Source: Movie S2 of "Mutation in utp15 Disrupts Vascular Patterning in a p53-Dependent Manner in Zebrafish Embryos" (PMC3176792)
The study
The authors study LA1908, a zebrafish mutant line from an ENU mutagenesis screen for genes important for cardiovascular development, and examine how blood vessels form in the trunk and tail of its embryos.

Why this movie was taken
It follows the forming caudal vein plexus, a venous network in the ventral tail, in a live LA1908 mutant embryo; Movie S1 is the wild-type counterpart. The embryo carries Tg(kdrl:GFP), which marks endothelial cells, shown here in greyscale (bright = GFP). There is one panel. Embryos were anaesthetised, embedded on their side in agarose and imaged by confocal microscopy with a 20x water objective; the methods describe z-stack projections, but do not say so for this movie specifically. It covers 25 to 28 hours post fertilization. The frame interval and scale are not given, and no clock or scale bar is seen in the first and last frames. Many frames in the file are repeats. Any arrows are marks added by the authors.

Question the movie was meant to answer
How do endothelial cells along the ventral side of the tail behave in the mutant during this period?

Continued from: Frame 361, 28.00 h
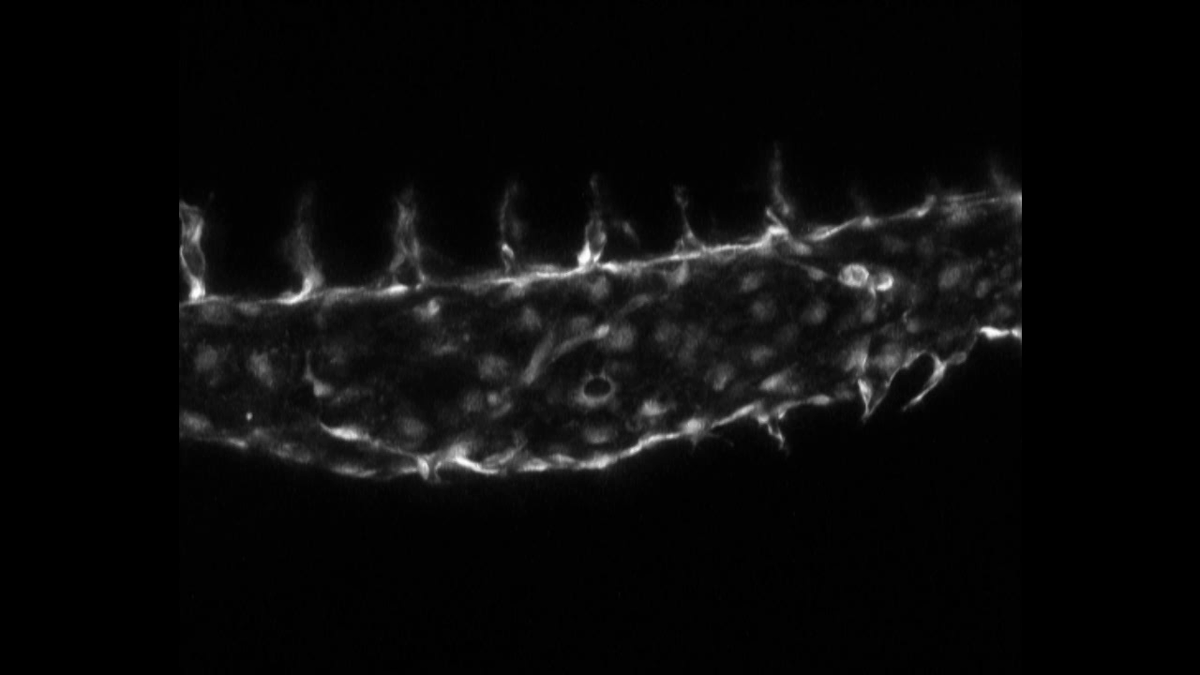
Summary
Endothelial cells in the tail normally build vessels in two directions: intersegmental sprouts grow dorsally from the artery, while venous cells sprout ventrally and reconnect into a plexus. In other work, the dorsal programme depends largely on VEGF and the ventral one on BMP [PMC7518251]. In this mutant the two diverged. Dorsal sprouts formed a graded series by about 25.6 h; the tallest nearly stopped after 26 h, but the third grew from about 0.6 to 0.9 of an intersegmental spacing between 26.4 and 28 h, and more posterior ones also lengthened. Ventral cells mostly stayed in a chain along the body axis. They probed briefly at 25.08–25.67 h. At 26.17–26.50 h one extended a tapered process that withdrew by 26.94 h, leaving an inward-pointing process at its site. A second appeared at 27.00 h and collapsed by 27.25 h. A ring-tipped process extended at 27.25 h, collapsed by 27.75 h, re-formed at 27.83 h and collapsed again. Toward the tip, cells kept longer spikes and reshaped arches; a faint strand closed one pocket at 27.83 h, which was open again by 28.00 h. Inside the tail, elongated cells intermittently lined up as an oblique cord. Hour labels follow file position and some images are held longer, so durations are approximate.

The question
Ventral endothelial cells extend protrusions but usually withdraw them, and I saw no clear case of a cell body leaving the chain to lead a sprout, or of a plexus loop that lasted; without a nuclear marker, cell-body position is inferred. The tapered process at 26.50 h, shortened at 26.67 h, and the ring-tipped process at 27.58 h, gone at 27.75 h, show this best. Nearer the tip, one spike lasted from 27.00 to 28.00 h and reached about 0.4 of an intersegmental spacing, similar to wild-type sprouts, so not every extension is brief or short. In the wild-type counterpart, several bright ventral sprouts persist through many images, the margin fills in around them, and enclosed spaces remain in the plexus. Continued dorsal growth argues against a general sprouting failure. The movie answers the behavioural question clearly for most of the ventral margin, but one embryo of each genotype cannot separate delay from permanent failure or identify the signal.

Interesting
1. The trunkward ventral group twice made a ring-tipped process (27.25–27.75 and 27.83–28.00 h). The tip could be a bleb or looped filopodia, cycling because adhesion, guidance or detachment fails; in bcar1 mutants, venous cells make fewer filopodia and do not detach efficiently from neighbours [PMC7518251]. I am confident of the recurrence, less so that one cell made both, since a strand links the stalk to an inner spindle cell. Mosaic membrane and F-actin reporters at higher speed could test this.

2. Cells near the tip held spikes and arches longer than cells farther trunkward, and came closest to closing a loop. Ventral cues or endothelial maturity may differ along the tail. Confidence is moderate, because posterior tissue may simply be younger. A BMP-response reporter, imaging beyond 28 h and stage-matched wild types could separate these.

3. Elongated cells formed an oblique cord between the ventral group and dorsal endothelium, clearest at 27.50–27.67 h. Cells that cannot exit ventrally might be redirected inward, or the cord may be a normal connection. In wild type the artery also stands apart from the vein as a separate band, which is not resolved here, so vessel separation may be altered too. Confidence is low, since focus and tilt shifts altered the view. Full z-stacks, junction labelling and photoconverted ventral cells would test contact and origin.

